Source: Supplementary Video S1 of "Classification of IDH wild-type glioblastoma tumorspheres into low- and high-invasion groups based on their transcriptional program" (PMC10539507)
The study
The authors grow tumorspheres from the tumours of newly diagnosed IDH1 wild-type glioblastoma patients, measure their behaviour in a 3D invasion assay, and use gene expression data to look for transcription factors that may control it.

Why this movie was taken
It is a representative example of the 3D assay used throughout the paper. A single tumorsphere of TS15-88 cells, tagged with the fluorescent protein copGFP, was placed in a mixed matrix of Matrigel and collagen type I before it gelled, with culture medium added on top. No drug or knockdown is mentioned for this movie. There is one panel, a merge: green is copGFP, marking tagged tumour cells; grey is the transmitted-light (DIC) image, which can also show cells with little or no green. Scale bar 100 µm. There are 37 frames, with no clock printed; the frame interval is not given. The related supplementary figure shows 0 h and 48 h, and the assay is usually scored at 72 h, so the exact time span is unsure.

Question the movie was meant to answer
How do the tumorsphere and its cells behave in the surrounding matrix over time, and does the area they occupy change?

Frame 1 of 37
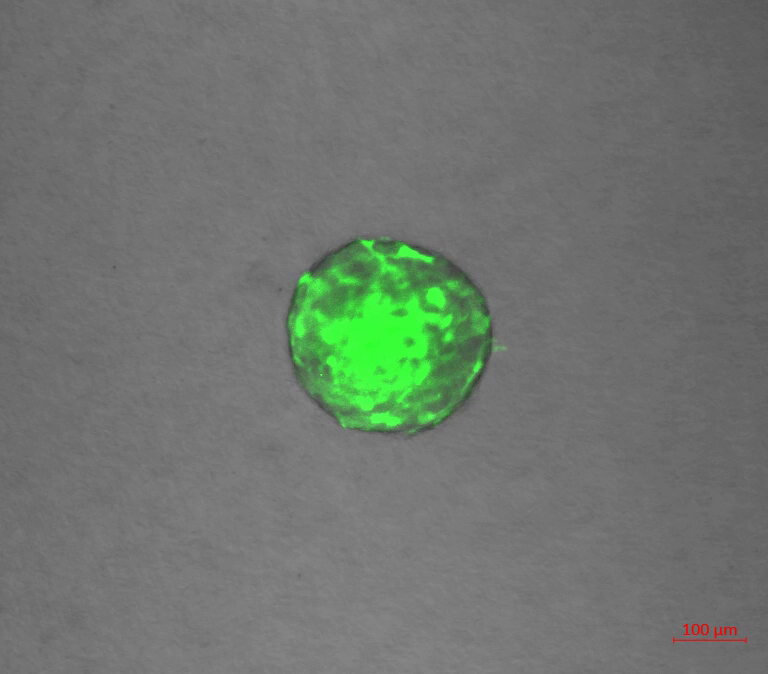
The tumour cells are still packed into one compact, cohesive tumorsphere, about 270 µm across, and invasion has scarcely begun. Its margin is smooth and the surrounding gel holds no tumour cells that I can make out. The one exception is a thin copGFP-positive process reaching some 15–20 µm out from one side, probably a cell's first protrusion testing the matrix.

Patient-derived glioblastoma cells grown as spheres hold together through cell–cell adhesion. Here the gel offers them collagen I fibres to grip and pull, and Matrigel supplies laminin and other basement-membrane ligands. In other glioma work, cells leave such spheres by extending actin-rich protrusions, engaging integrins, contracting with myosin II to drag the nucleus through pores, and partly digesting the matrix with proteases. The assay asks whether these cells do this, and how far the occupied area grows; proliferation could also enlarge it, so dispersal must be told apart from swelling.

copGFP is uneven: some elongated cells at the surface are bright while neighbours are dim, probably because expression varies between cells. The brighter middle partly reflects greater thickness and signal saturation, so it does not show that core cells are healthier or more numerous.

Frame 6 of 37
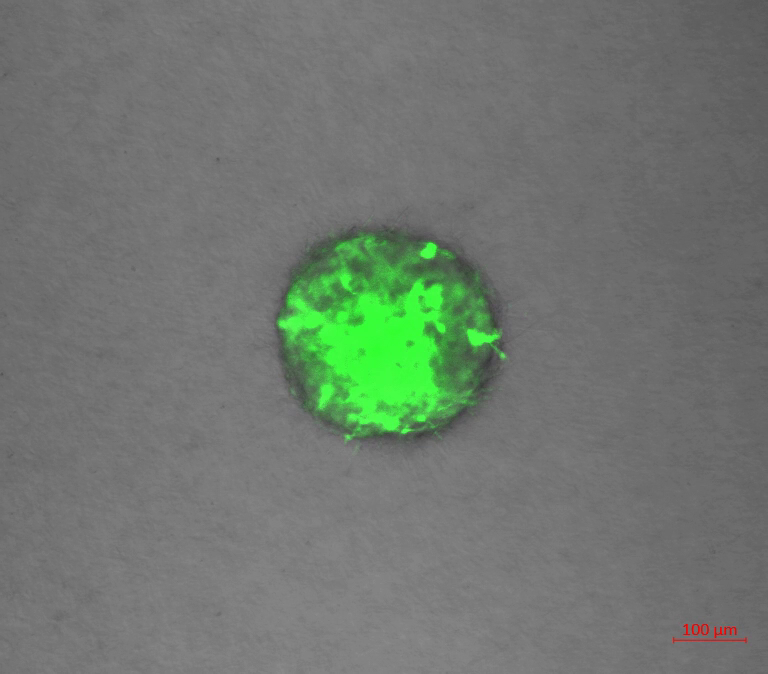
The tumorsphere is already drawing the gel in while its surface cells begin to probe it, and no cell has left. Gel texture shifts toward the sphere from every side, roughly 35–40 µm near it and less farther out. The pull is fastest in the first step, about 12 µm, and slows to about 5 µm per step by frame 6. Motion that converges on the sphere and fades with distance does not fit stage drift. In other work, glioblastoma spheroids also contract far-field collagen before cells migrate, through surface tension, cell–matrix attachment and slow fluid flow (PMC11069407). Settling of the fresh gel could add to it here.

The smooth margin has turned fuzzy, with fine radial strands, many showing little copGFP. These are probably thin protrusions from dim cells, though collagen pulled into alignment could look similar. The process seen at the start belonged to a cell that beaded and branched at its tip, then filled out into a bright body at the margin. Its tip keeps its place while nearby gel slides inward, so it probably slips or keeps re-extending rather than holding one fixed grip. At the opposite lower edge, processes extended and then largely withdrew, partly carried in by the gel.

The sphere has nevertheless widened to roughly 295 µm, about 10%. Surface cells loosening and pushing outward probably explain this, but proliferation or slight flattening could contribute. One elongated surface cell has rounded up, perhaps retracting or preparing to divide.

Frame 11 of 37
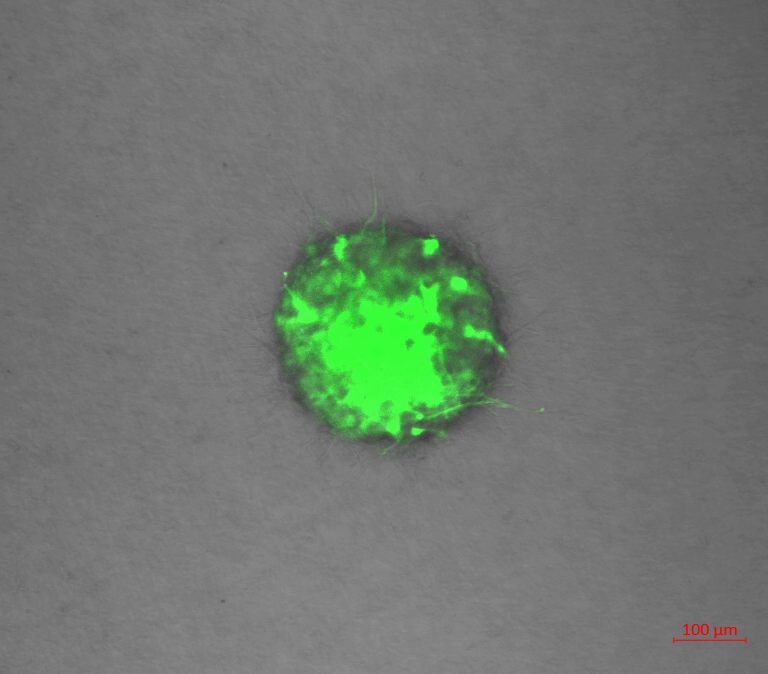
The surface cells have moved from short probes to long-range exploration, although no cell body has left the tumorsphere. One copGFP-positive process crosses the lower margin and, over the last few frames, reaches a beaded tip about 75 µm into the gel. Another, at the upper edge, rises early in the interval and persists at roughly 60 µm. Thin, long and lasting extensions like these suggest actin- and microtubule-supported processes with adhesive tips, probably tracking collagen fibres. Fine radial strands with little copGFP have also lengthened, so dim cells probably take part.

The gel keeps moving toward the sphere, but only about 2–3 µm per step, some 12 µm in all, so the fast early contraction has settled into a slow steady pull and these processes extend against it. The bright cell at the margin holds its tip in place, but its body slims without moving outward, so it makes no net progress. The rounded cell near the upper edge has become angular again, with no visible division.

The compact mass has widened only to about 305–310 µm, so reach is growing much faster than occupied area. Bright cells changing shape and place within it suggest internal rearrangement, though shifts in depth could contribute.

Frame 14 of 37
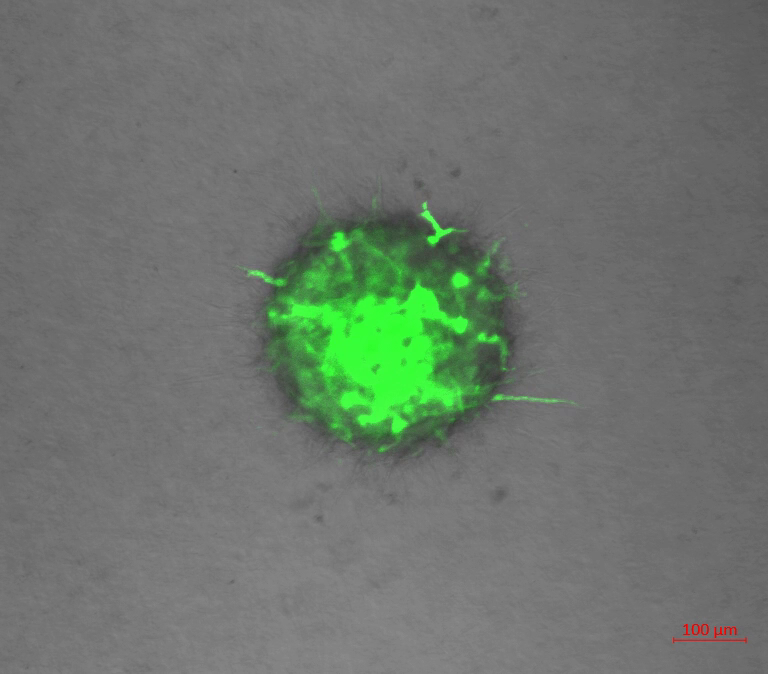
Some surface cells are now moving cell contents into their processes, the step between exploring the gel and leaving the tumorsphere. At the upper edge, a compact copGFP-bright cell has sent out branches. One side branch is then lost, while the two outward ones persist and brightness gathers at their junction as the rear thins. This suggests branch selection followed by cytoplasm, perhaps the nucleus, being drawn forward, probably by myosin II.

The lower process now reaches about 110 µm; it advances early, then stalls while its shaft thickens. A new, thick process emerges at the left margin and lengthens to about 50 µm. Another cell bends its process along the sphere's surface, so not every probe commits outward.

The cohesive mass has widened to roughly 325–330 µm, with a denser fringe, yet no cell has clearly detached. Most of that widening comes in the first step, when the gel also jumps about 12–15 µm toward the sphere, roughly five times the steps on either side, and the upper cell's branches appear fully formed. That step probably spans a longer, unrecorded time, so the change looks more sudden than it was. Specks appearing in the gel at the same moment suggest some refocusing too.

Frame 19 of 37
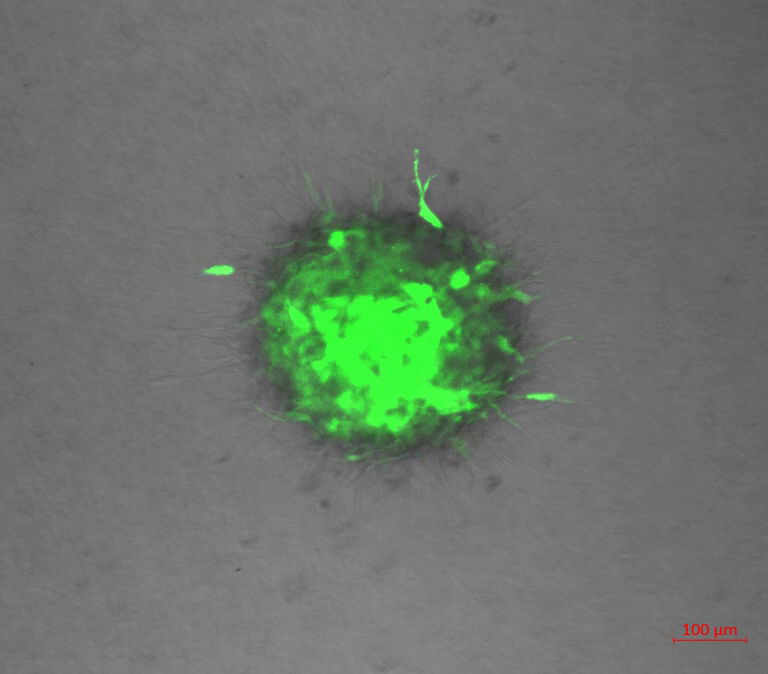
The first clear escape happens here: surface cells convert processes into whole-cell movement. At the left margin the thick process swells along its length while its tip advances about 40 µm. The tip then nearly holds its position, although the gel creeps about 13 µm toward the sphere over the interval, as a spindle-shaped body gathers behind it and the rear connection disappears. This cell now lies about 35 µm beyond the tumorsphere, although a thin, dim tether could go undetected.

The lower cell follows the same route, its body moving out along a process laid down earlier, without comparable tip advance. This extend, grip, pull and release sequence probably uses integrin adhesion and myosin II to bring the nucleus forward. At the upper edge, the rightward branch is now lost as well, leaving one leading branch that extends about 70 µm and forks while the body stays near the margin.

The main mass widens to roughly 350 µm and sends out further processes, so individual dispersal now adds to swelling.

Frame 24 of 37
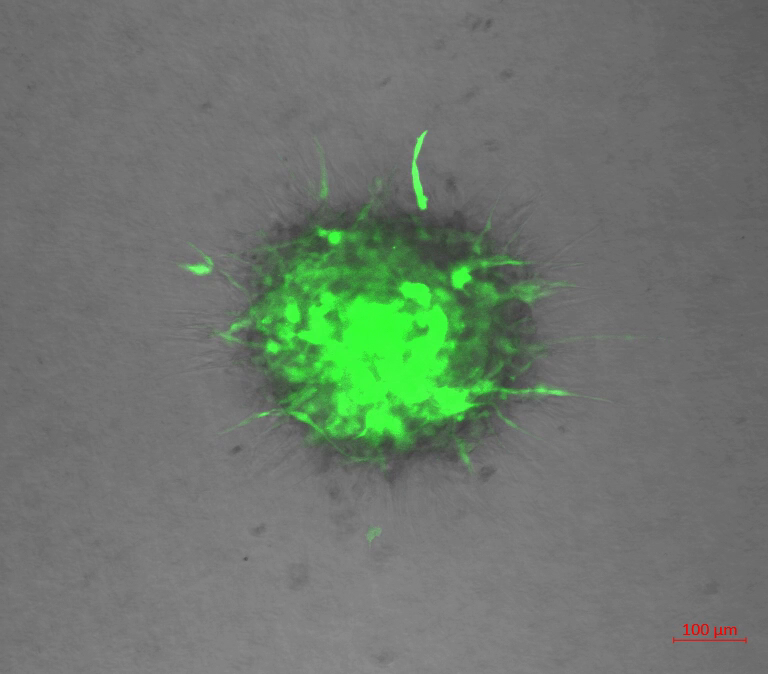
Invasion now spreads to more cells, while those already outside steer and re-polarise. The upper cell commits: it absorbs its side branch, material swells up the surviving shaft, and the rear leaves the margin. Front and rear each move about 25 µm, leaving a long rod with its rear in the fringe of protrusions. A later side sprout is lost too, which fits repeated sampling of the matrix before one leading process wins, probably through competing actin growth and adhesion.

The escaped left cell first shortens into a compact body, then forks and moves about 25 µm outward along one arm. The lower right cell instead extends its front about 45 µm while a strand still joins it to the tumorsphere, so its escape is incomplete.

Below the mass, a dim copGFP-positive cell appears and travels outward about 25 µm per frame, ending roughly 85 µm away. Its departure was unseen, so it may have left at another depth. New processes lengthen around the margin, and the mass widens only about 5–7%, so dispersal increasingly outpaces swelling.

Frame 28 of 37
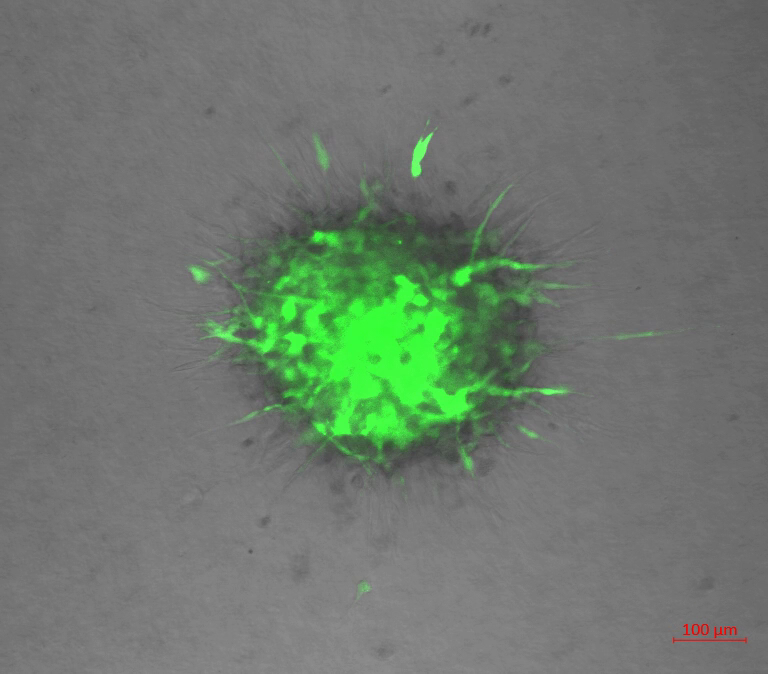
Invasion is now mostly completion: several cells move their bodies along processes they laid down earlier. The upper cell shows the rear-release step most clearly. Its front stays put while its rear pulls up about 40 µm, mostly in the first two intervals, and the long rod shortens to a thick spindle. That burst then pause suggests rear adhesions yielding to myosin II contraction. Above the upper left margin, a swelling, perhaps the nucleus, travels outward along its process until the cell lies clear. To the right, copGFP gathers in the distal part of a thin process, forming a spindle whose link to the mass is no longer visible.

The dim lower cell repeatedly extends a leading process and follows it, covering about 70 µm. By contrast, the left escapee loses its fork and stalls, and the lower right cell withdraws its thin tip while still attached, so progress is reversible.

New processes lengthen, especially at the upper right, but the mass barely widens. Its bright interior becomes patchier, perhaps through rearrangement or loosening.

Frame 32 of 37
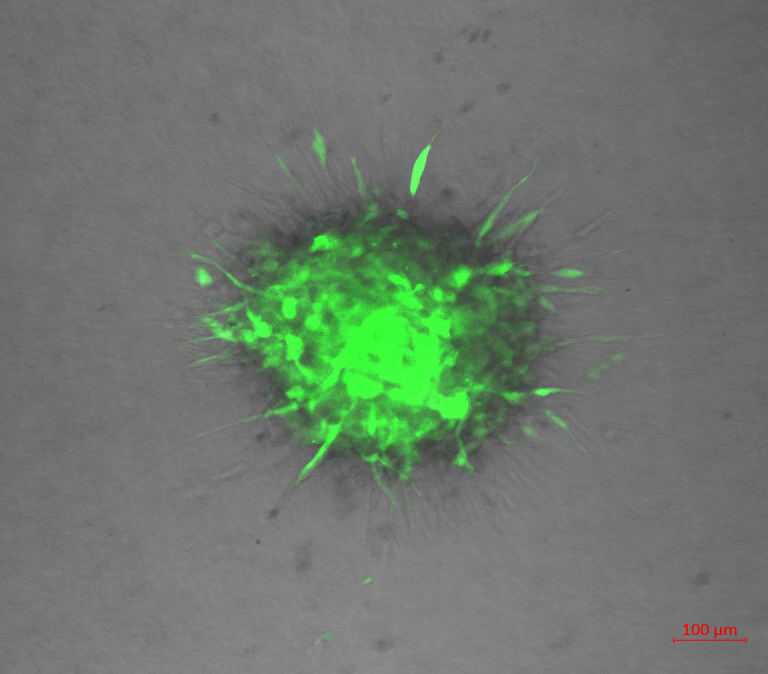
The slow contraction of the gel continues while cells invade through it. Gel texture and specks shift about 10 µm toward the tumorsphere from every side, close to the pace held since frame 12, and up to about 16 µm beside the lower left margin, where a new process points. Steady pull that converges on the sphere fits traction on collagen better than stage drift, with the local excess suggesting that single cells add to it.

The upper cell reverses: its rear extends about 25 µm back toward the mass, then pauses, while its body smooths into a spindle with a fine outward tip. Gel movement explains only part of this, so its outer adhesions probably weakened. The compact left escapee makes no outward progress.

The dim lower cell instead extends a process and transfers most of its signal about 90 µm outward, leaving a small copGFP-positive spot that shifts only with the gel. The spot could be a shed rear fragment or a second small cell.

New thick processes emerge at the lower left and left margins, and a spindle separates at the right. A faint strand now joins the earlier right-hand spindle to the mass, so its escape was not established. The mass itself barely widens.

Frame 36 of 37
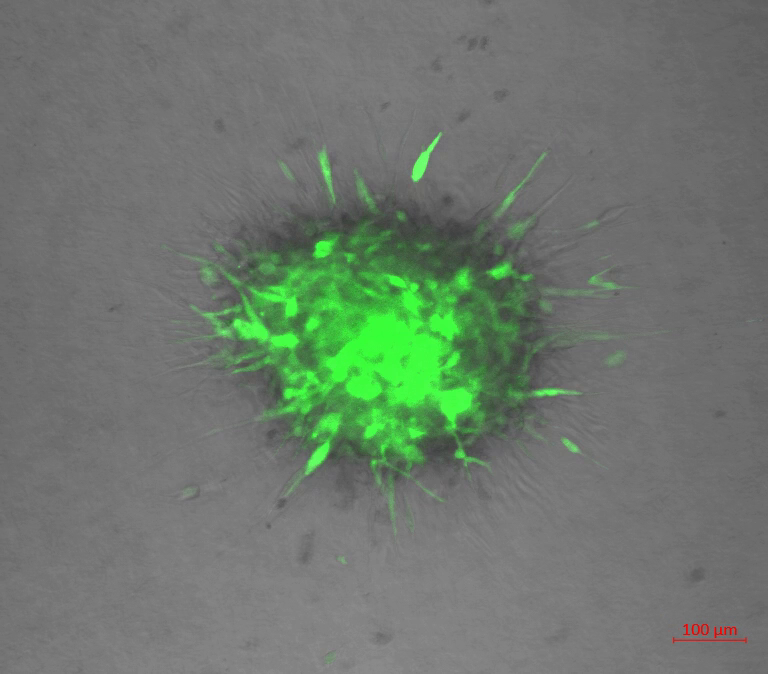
The invasion is a tug-of-war: the matrix keeps contracting while individual cells move outward against it. Most gel again moves about 10 µm toward the tumorsphere, but specks just beyond the lower left margin move 17–25 µm, beside a thick process reaching toward them, as if that cell pulls locally on top of the general contraction. Against the inward flow, the upper cell resumes escape. Its rear advances about 20 µm, mostly in the first step, while its tip moves inward roughly with the gel, as expected if the tip stays anchored and myosin II pulls the rear forward.

In that lower left process, a body gathers as a finer tip extends, probably bringing the nucleus out. Two right-side spindles travel roughly 40–50 µm; one then forks to sample new directions. Beyond the lower left margin, a cell seen mainly by transmitted light moves about 50 µm outward, so weakly copGFP-positive cells invade too.

The left escapee dims without advancing, perhaps leaving focus. The small spot below stretches and moves about 45 µm, beyond gel drift, so it is probably a small motile cell or part of one rather than debris. The mass barely widens; dispersal drives further spread.

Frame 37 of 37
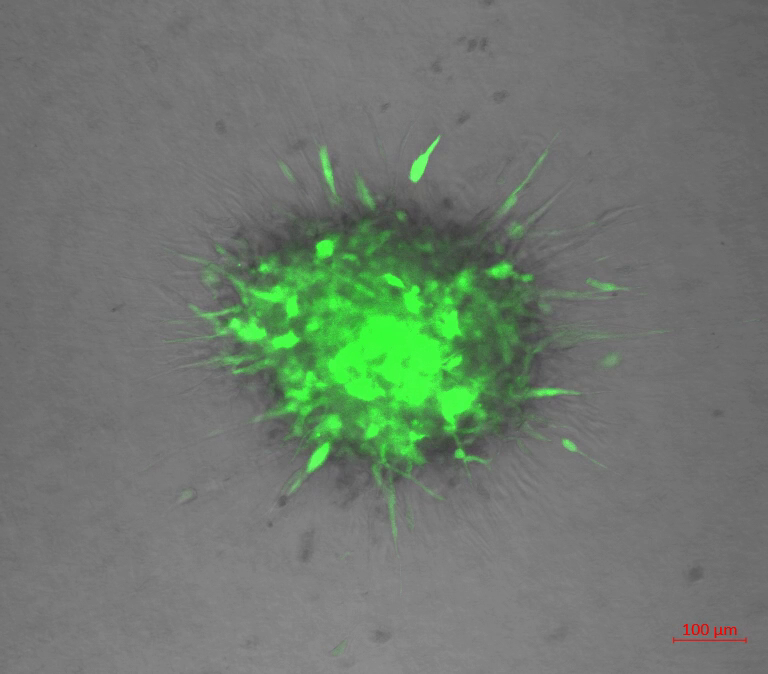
The tumorsphere ends with invasion still under way: a cohesive core remains while its margin keeps feeding single cells into a contracting gel. In this last step the gel moves inward a further 2–3 µm, and the upper cell drifts with it while keeping its shape, so it gains no ground. The forked right-side cell loses its side arm and becomes one outward-pointing spindle, again fitting actin and adhesion competition that leaves one leading process. At the upper right, a process lengthens about 30 µm while its body stays near the margin; at the left margin, a long strand loses its thick root in the mass while its outer part stays in the gel.

The dim lower cell shifts about 15 µm back toward the mass, more than nearby gel, so direction is not fixed. The small spot almost vanishes, leaving its identity unresolved.

Over the movie, the occupied area clearly grows, first through loosening and swelling, perhaps with proliferation, then mainly through protrusion and dispersal. Meanwhile the surrounding gel is drawn in by more than 100 µm in all, so outward reach understates how far cells travel through the matrix. Weakly labelled cells and shifts in depth make copGFP alone an underestimate.

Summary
Glioblastoma cells in this tumorsphere invade by drawing the gel in, reaching into it with thin processes and then moving their bodies along them, while most cells stay together in a cohesive core. At frame 1 the sphere is compact, smooth and about 270 µm across. Gel contraction is the first response: the gel moves toward the sphere from the first step, about 12 µm then, slowing to 2–3 µm per step by frames 7–8 and staying near that rate to the end. By frame 6 surface cells probe the gel, and by frame 11 processes reach 60–75 µm with no body outside. Around frames 14–19 cell contents move into selected processes, and the first cell clearly escapes. Through frames 24–28 more cells follow: a held front, a gathering body and a released rear fit integrin adhesion with myosin II contraction, although neither molecule was imaged. Branches are lost, and some cells stall, withdraw or reverse. The interval is unknown, and the step from frame 11 to 12 probably spans extra time, so frame numbers give order, not speed per hour.

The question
The tumorsphere spreads, and the area it occupies clearly grows. The main mass widens from about 270 µm at frame 1 to roughly 400 µm at frame 37, a little more than doubling its projected area; counting processes and escaped cells, the gain is larger still. It grows even though the gel around it moves inward. Frames 1–11 show contraction, loosening and probing, frame 19 the first escape, and frames 24–37 dispersal around a mass that widens slowly. The movie answers the question clearly in direction but only partly in amount and cause. It is one untreated sphere in a single view, timing is uncertain, dim cells escape a copGFP threshold, and proliferation, flattening and loosening cannot be separated.

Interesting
1. The gel contracts toward the sphere before any cell leaves, fastest at the start, and more than 100 µm in all by frame 37; late on, specks beside a lower left process move about twice as far as the rest. Whole-sphere tension may act first, with single-cell traction adding later. In other work, glioblastoma spheroids contract far-field collagen before migration (PMC11069407), and in fibrosarcoma spheroids myosin II or ROCK inhibitors largely abolish the contraction and reduce invasion (PMC4791242). Confident of the movement, moderately of the cause, since a setting gel may also shrink. Test with embedded beads, collagen reflection imaging and myosin II inhibition, with a cell-free gel as control.

2. Invading cells lose side branches and bring the rear up to a held front, as the upper cell does by frame 28. This could mean that competing adhesions select direction before the nucleus moves. Confident of the shapes, less of the mechanism. Test with nuclear, actin and adhesion reporters, and local ablation of one branch.

3. Weakly labelled cells also invade, and the dim lower cell travels farthest before drifting back. Low copGFP could mark a distinct cell state or simply low expression, depth or poor focus; confidence in a distinct state is low. Test with a nuclear dye, 3D tracking, and sorting bright and dim cells for separate invasion assays and sequencing.

